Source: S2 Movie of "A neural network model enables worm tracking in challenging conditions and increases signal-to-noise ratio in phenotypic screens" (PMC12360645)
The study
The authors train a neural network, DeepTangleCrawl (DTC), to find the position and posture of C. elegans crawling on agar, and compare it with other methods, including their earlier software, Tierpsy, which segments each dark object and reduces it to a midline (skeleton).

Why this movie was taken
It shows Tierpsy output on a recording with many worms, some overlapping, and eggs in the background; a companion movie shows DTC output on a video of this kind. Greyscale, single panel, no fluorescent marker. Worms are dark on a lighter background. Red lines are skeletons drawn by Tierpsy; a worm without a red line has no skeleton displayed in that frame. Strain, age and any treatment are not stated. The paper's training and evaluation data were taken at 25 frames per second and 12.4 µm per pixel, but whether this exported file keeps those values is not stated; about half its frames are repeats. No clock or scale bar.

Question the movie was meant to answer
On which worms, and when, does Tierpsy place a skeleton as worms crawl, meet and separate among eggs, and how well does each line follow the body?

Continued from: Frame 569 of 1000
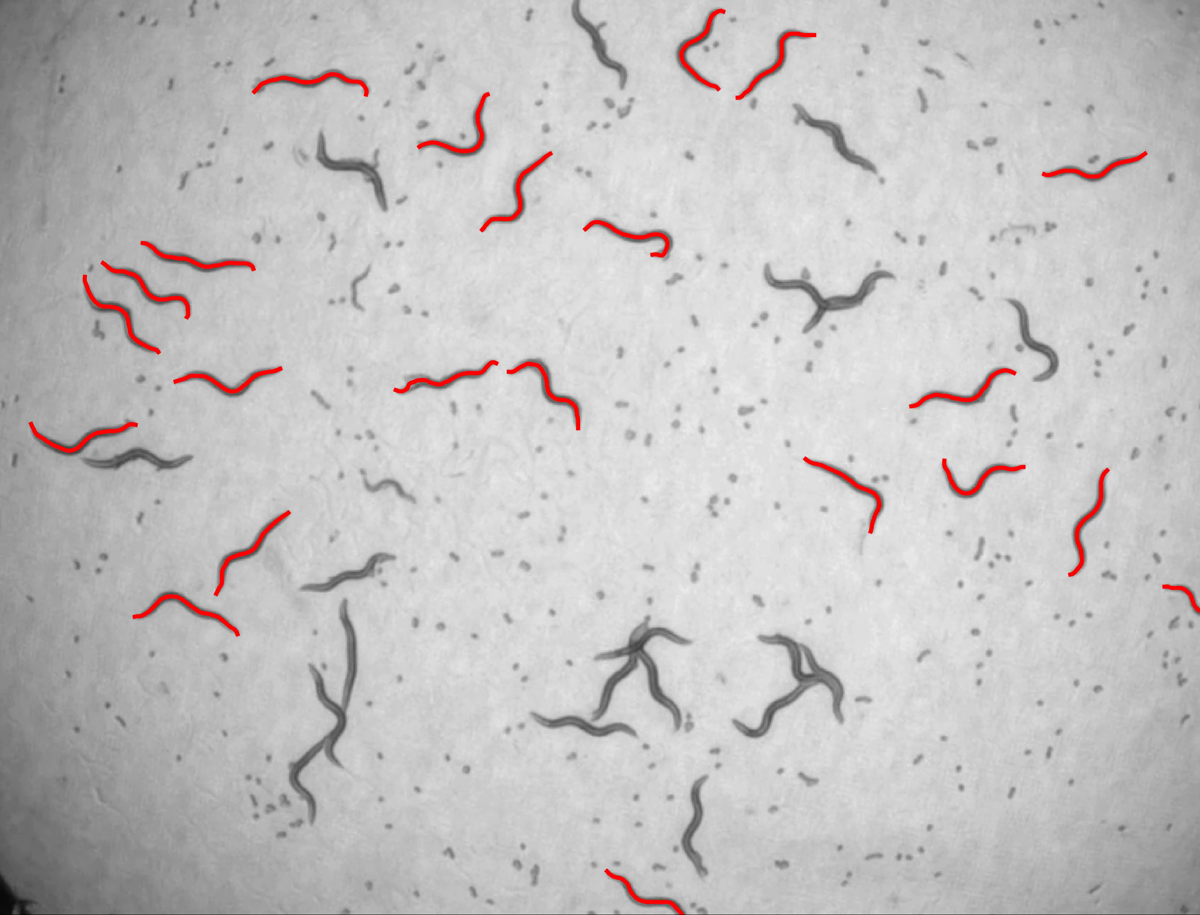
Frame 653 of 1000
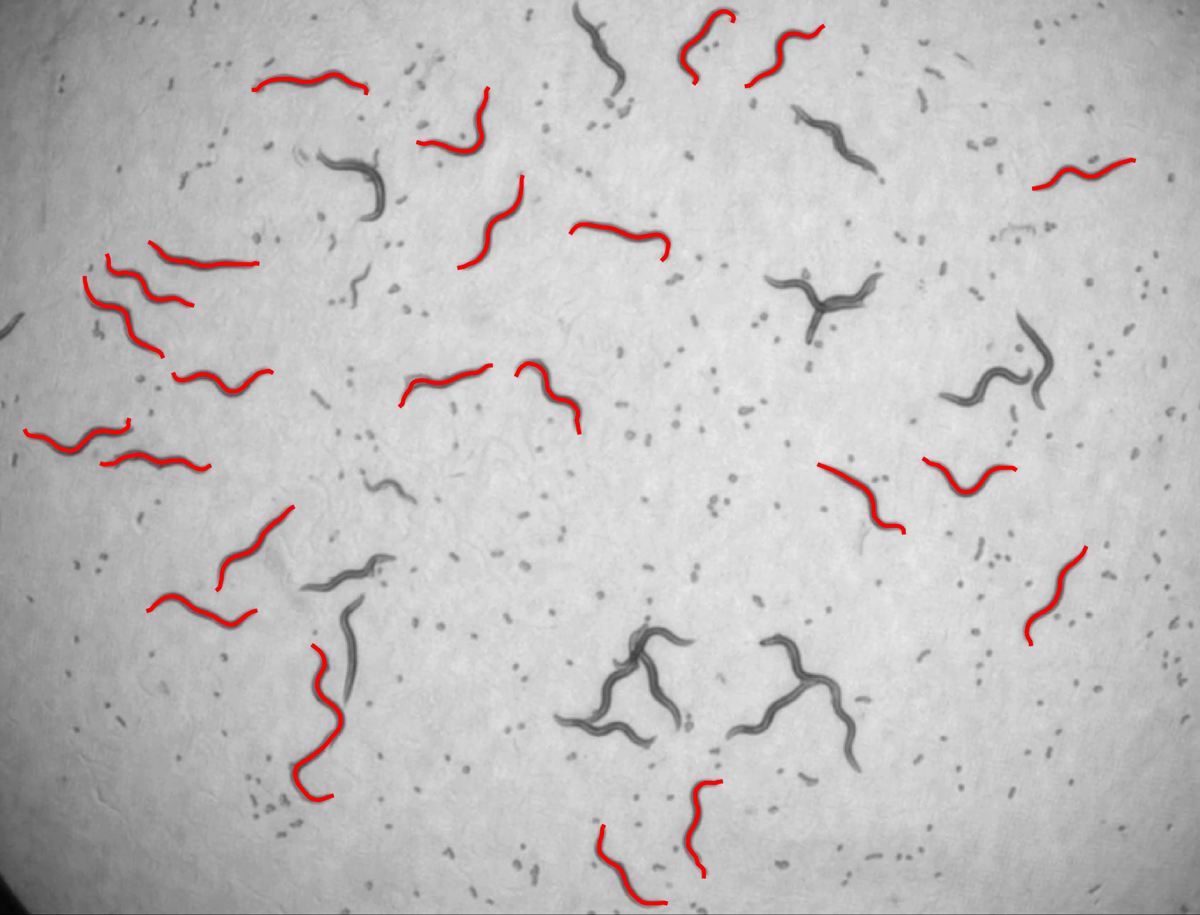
Crawling is bringing two worms at the right close together while easing several other contacts. One uncurls its bent end and its neighbour's near end hooks toward it, both with lines. The lines vanish one after the other, some eight frames apart, while a gap of about half a body width still shows, and the worms then settle almost against each other. Tierpsy can therefore lose animals before visible contact, perhaps because blurred edges merge in its segmentation. Nothing distinguishes a chance meeting from attraction.

The left pair drifts apart, and the second worm regains its line. At the lower left, the upright worm draws largely clear, and one of the remaining pair slides up along its partner so that its protruding end shrinks away. Tierpsy then draws one line about 1.8 worm lengths long, probably two overlapping animals, again fitting acceptance of a smooth merged outline.

In the lower-middle groups, an unlined worm slides into its neighbours, an end that had slid out draws back, and the third worm pulls its trailing end along the right-hand pair, all without lines. The bottom worm gains a line as one end bends. The far-right worm travels about 0.6 of a body length, its line blinking off once. A line briefly appears along the edge of the dark corner, where no worm is visible. The four-ended crossing persists.

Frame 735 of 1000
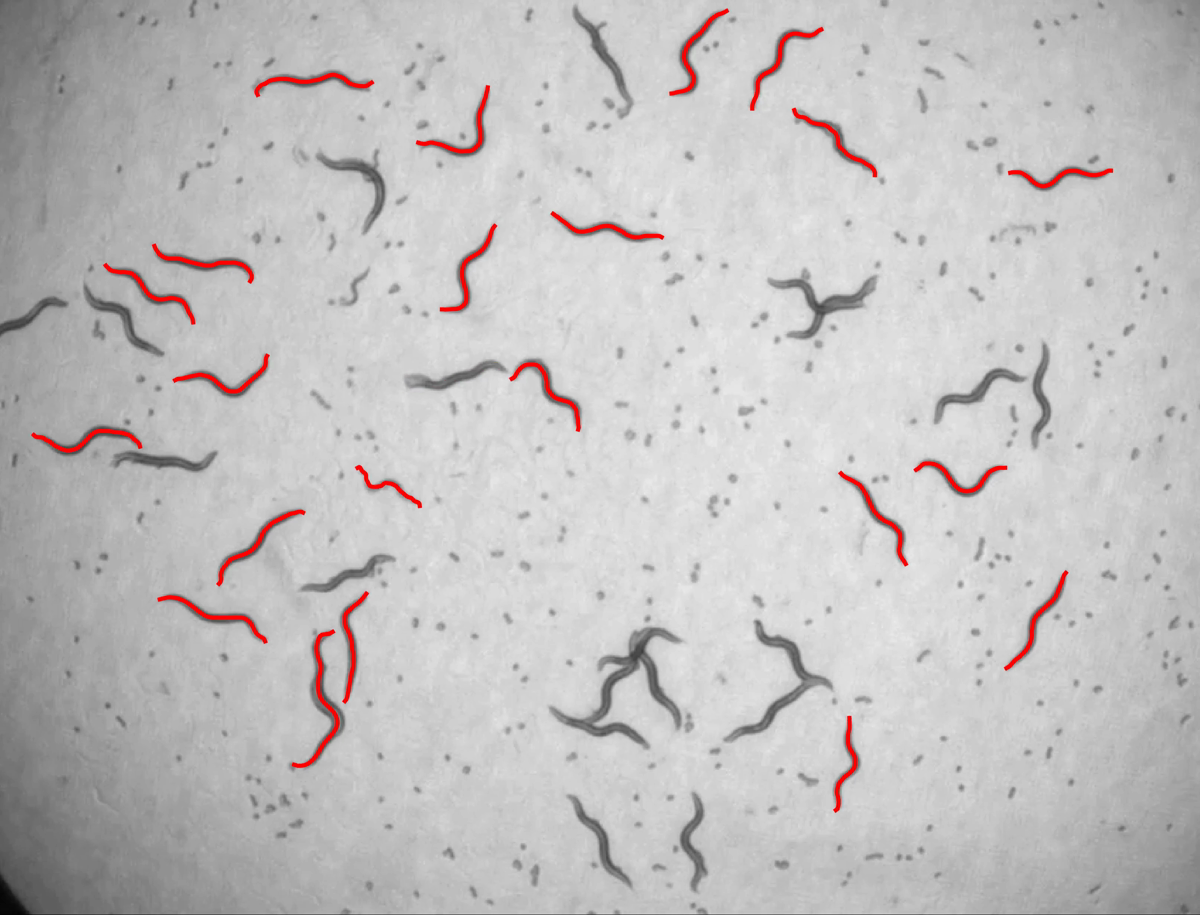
The clearest change is that the third worm leaves the right-hand lower-middle tangle. It had entered tip-first from above and now slides out on the far side in the same direction, so it has crawled straight through the pair rather than turned back. Its trailing end clears the group and it gains a line, while the V-shaped pair left behind stays unlined. In the left-hand group, the end that had drawn back slides out again, so that animal is moving back and forth within the contact.

At the right, one of the two closely placed worms slides about a third of a body length past its neighbour, and the gap reopens before either regains a line. At the lower left, the upright worm gains its own line with little movement. The long line beside it shortens from about 1.8 to 1.5 worm lengths, probably because two overlapping animals slide further along each other.

Smooth solitary crawling is tracked well: above the centre, one worm advances about 0.4 of a body length and another straightens its hooked end, both with lines. Other losses do not follow contact. Both bottom worms lose lines while isolated, one after sliding about a quarter of a body length. Two at the left lose theirs almost in place; in one, the line already ran off-centre beside a forked end, again suggesting a merged object. The pale small worm regains a jagged line. One arm of the four-ended crossing hooks, so the animals there are still active though untracked.

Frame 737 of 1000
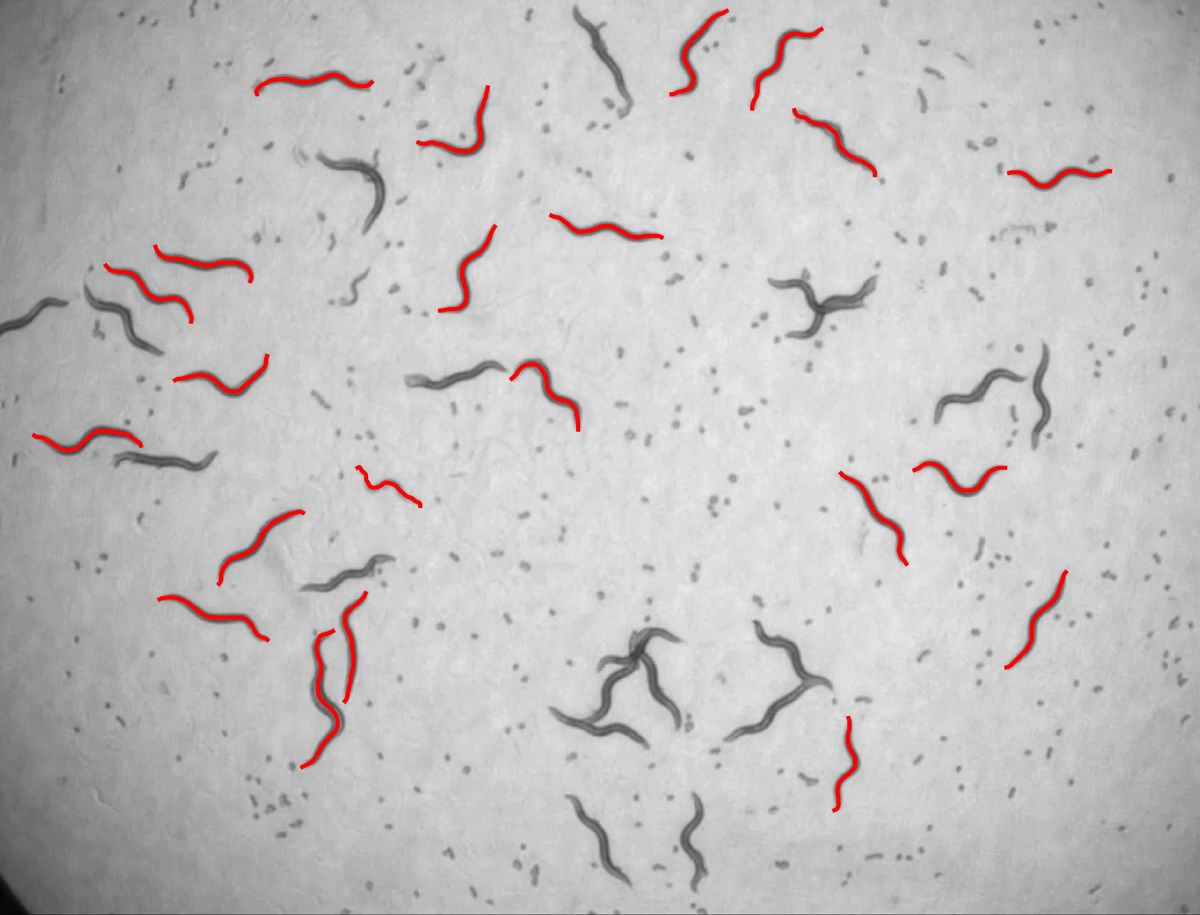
The worms barely move over these two frames, too short a time for a body wave to travel far. A few solitary animals slide slightly along their axes, and the same worms carry lines as before. The V-shaped pair, the lower-middle tangle and the four-ended crossing keep their contacts and stay unlined, as do both bottom worms despite being isolated.

The one noticeable change is at the lower left, where the free lower end of the over-long skeleton goes from hooked to nearly straight while the rest stays in place. This could be a quick bend of a worm's tip, since small, fast head movements are known from other work. But the line covers the tip and the head is not identified, so a changed outline could equally explain it. Dark body still shows to one side of that line and then the other along its middle, which supports two overlapping animals being traced as one.

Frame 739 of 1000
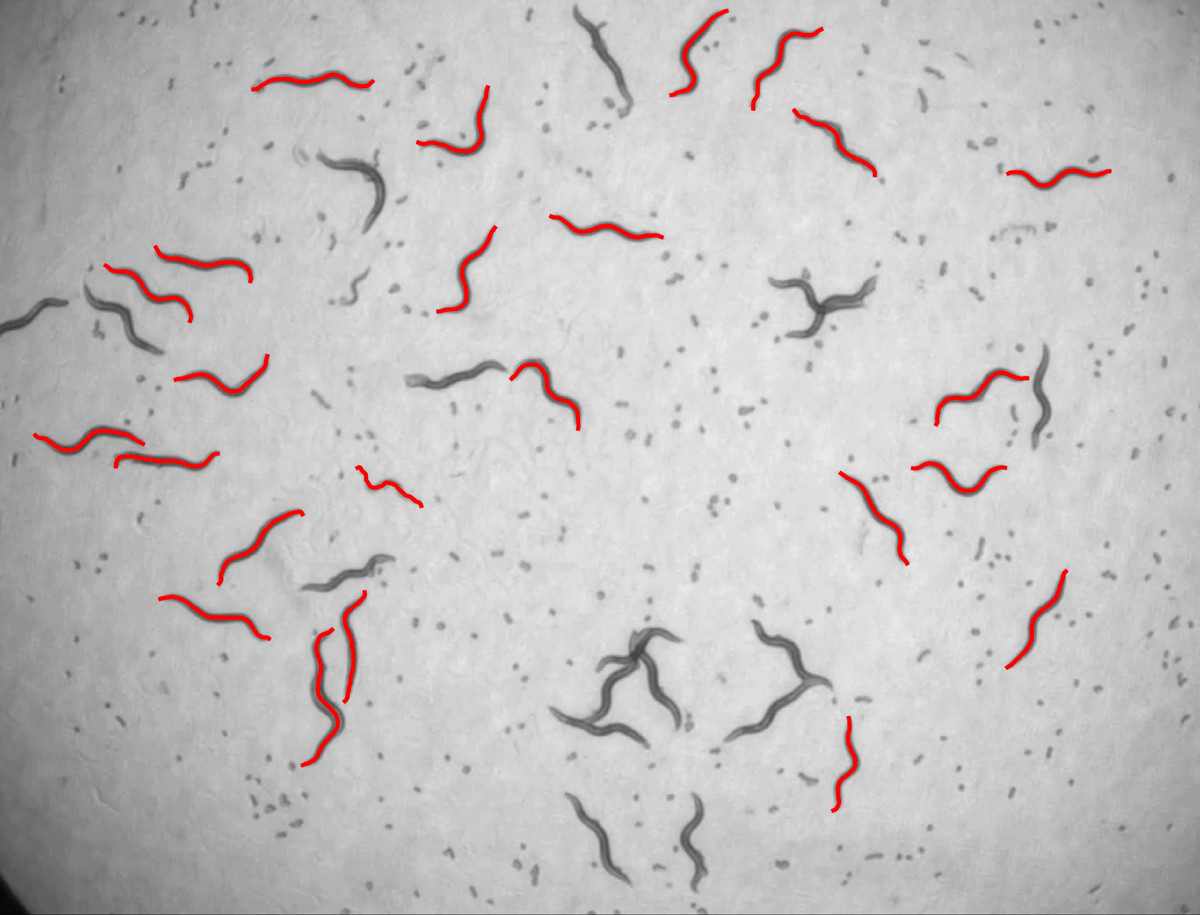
The worms hold almost the same postures over these two frames, yet two regain skeletons, so the change is mainly in segmentation rather than in neuromuscular activity.

At the left, the worm with the forked end gets a line again with no visible change in its body. The line follows most of the body, then hooks abruptly at that end, probably into one prong of the fork. The prong may be an egg or debris merged with the outline, so the hook should not be read as a real head or tail bend. Tierpsy evidently tolerates a small spur in some frames and not others.

At the right, one of the two worms that had met regains its line, with its tip very close to its neighbour. Tierpsy has probably resolved the narrow gap between them, but the neighbour stays unlined, so separation alone does not guarantee a skeleton. The lower-middle tangles and four-ended crossing remain unlined, and the over-long lower-left line persists.

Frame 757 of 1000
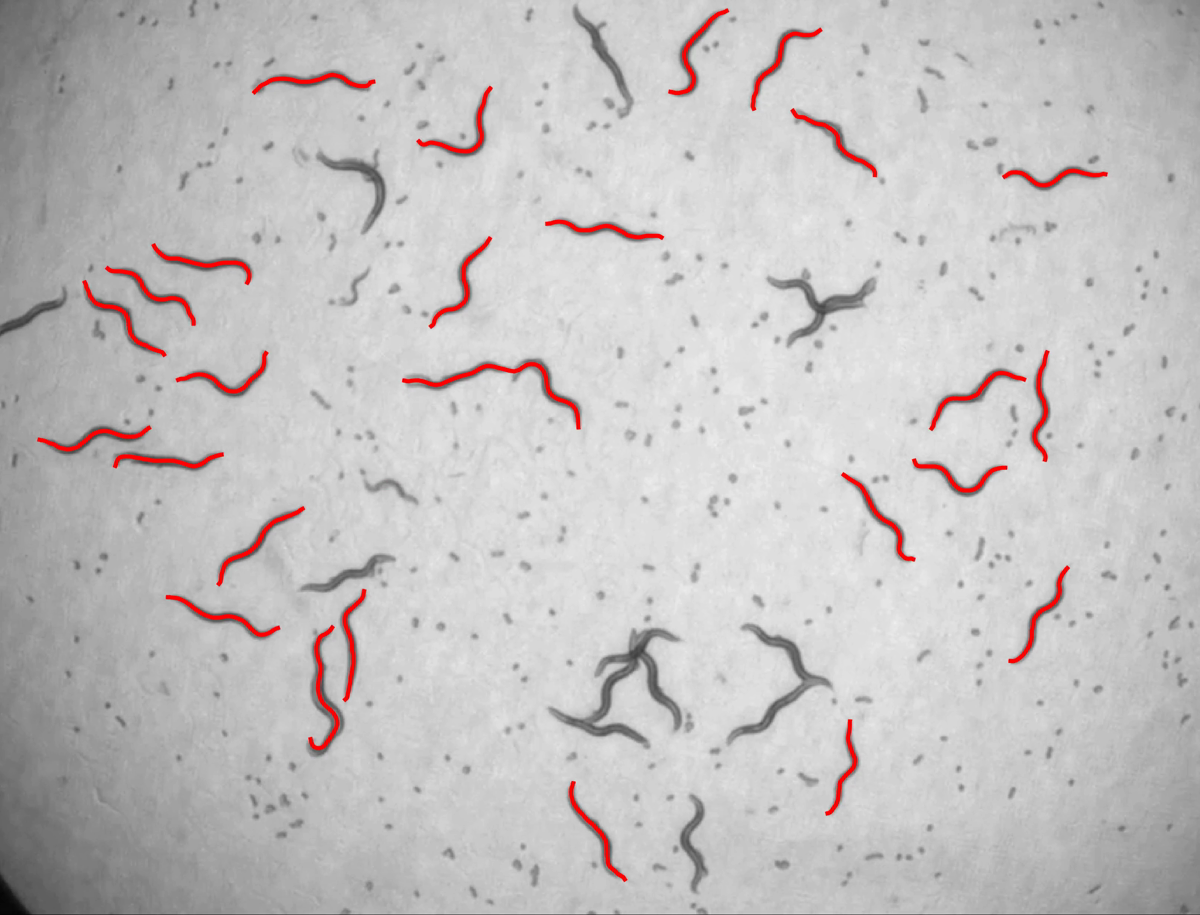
The worms make only small, axial crawling movements here, and the largest skeleton change again comes from two animals lying end to end. Left of centre, an unlined worm's tip lies almost against its lined neighbour. With hardly any movement, Tierpsy replaces the single line with one double-length skeleton. It first cuts jaggedly outside both bodies, probably a blend of the old and new outlines, then follows them.

At the right, the remaining unlined worm of the pair that had met slides a short way along its axis and gains a line, so both animals are tracked again after separating. At the lower left, the over-long skeleton's free end curls progressively back into a hook. This gradual change favours a real bend over outline flicker, though the head is still unidentified.

A bottom worm and one at the left regain lines almost in place, while the pale small worm loses its own, so segmentation explains these better than behaviour. One arm of the four-ended crossing shifts, but it and the lower-middle tangles remain unlined.

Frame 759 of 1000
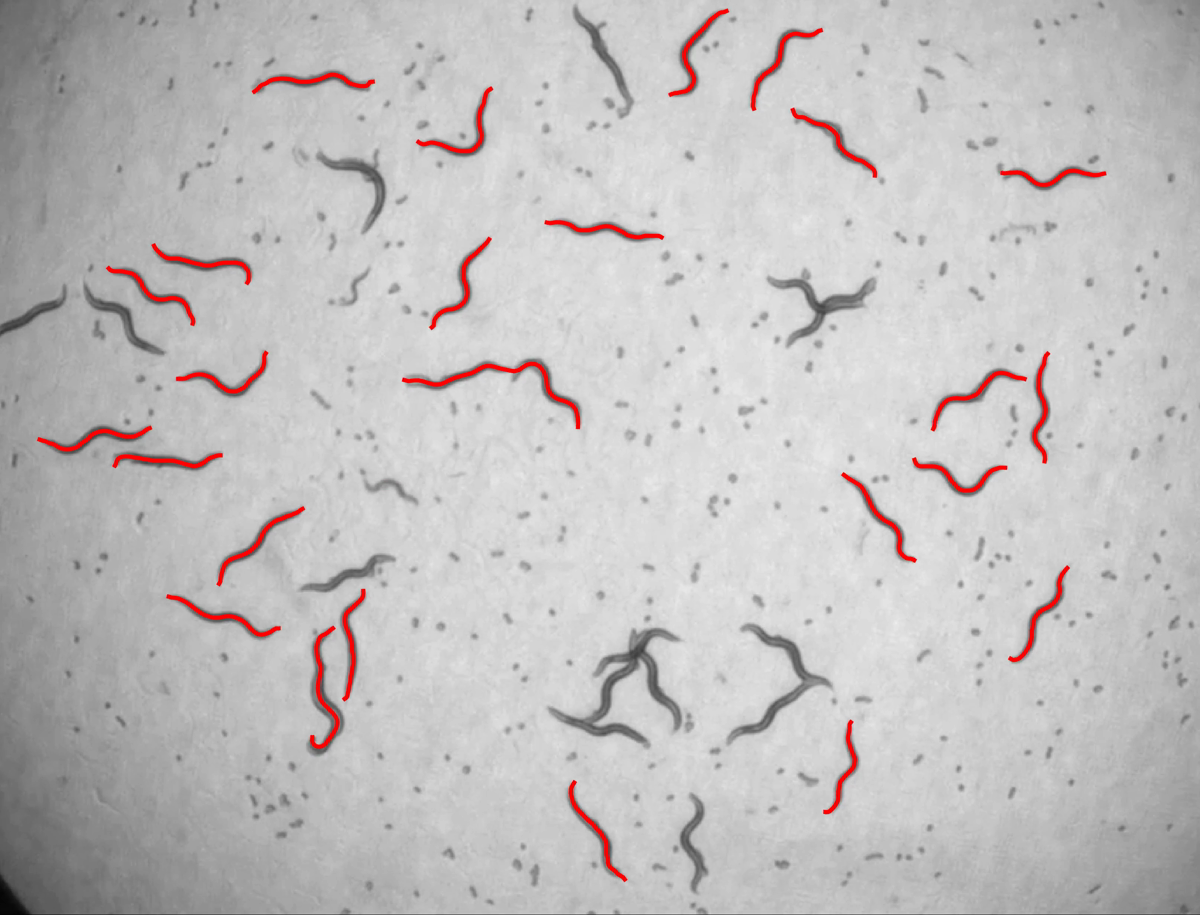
The worms hardly move over these two frames, and the double-length skeleton, the lower-middle tangles and the four-ended crossing are all unchanged. A few solitary animals slide slightly along their axes with their lines following.

The one clear change is at the upper left, where the worm facing the animal cut off by the left edge loses its skeleton while keeping the same bends. This ends a brief flash rather than a long run: the line had come back only about eight frames earlier, after nearly fifty frames without one, and it followed the body closely while it lasted. The uncovered body is dark and smoothly tapered, with no obvious spur, and a gap separates its tip from that neighbour. Neither a new posture nor visible contact with a worm or egg explains the loss. However, this worm kept its line for a long time before the neighbour crawled in, and has flickered since, so the nearby tip may hold the outline at the edge of Tierpsy's threshold; that is a guess. The gap should not be read as a pause or turn.

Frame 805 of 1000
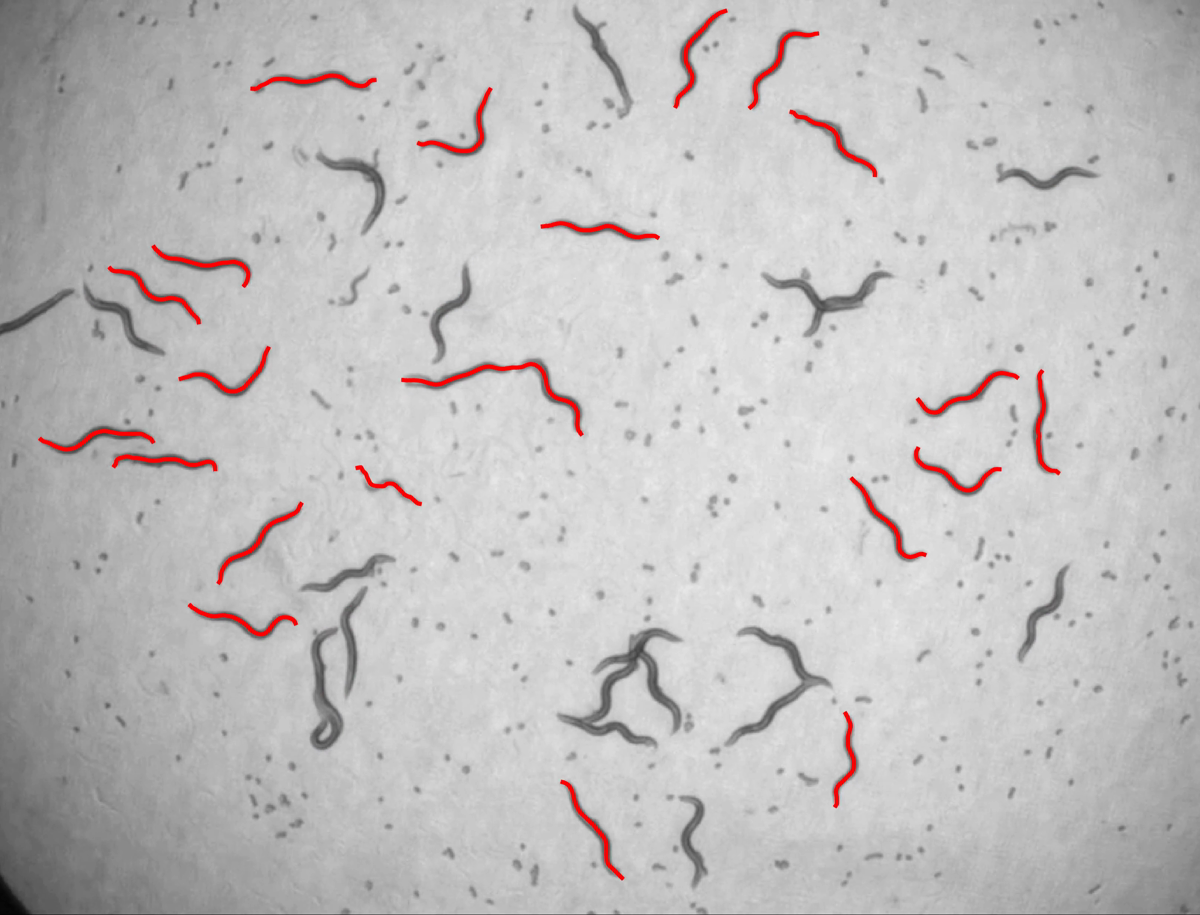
The clearest behaviour is at the lower left, where the free end of the overlapping pair tightens from a hook into a closed loop, probably by sustained bending on one side of the body. The over-long line drops early, before the loop is fully closed, so a merged outline is no longer accepted once it curls tightly. Later, the pair's opposite end swings toward the upright worm, which loses its line while a gap of most of a body width still shows; the tip comes almost against it only afterward. Proximity, rather than visible contact, seems enough for that loss.

Above the double-length skeleton, a worm slides about a quarter of a body length toward it. Its line vanishes while some three body widths still separate them, too far for merging to be a likely cause. In the four-ended crossing, the lower arm shortens as an upper-right arm extends, suggesting one animal slides through along its own axis, untracked.

Several solitary crawlers keep their lines as their bends shift. The upper-right and far-right worms lose theirs alone, while the pale small worm gains a jagged line almost in place.

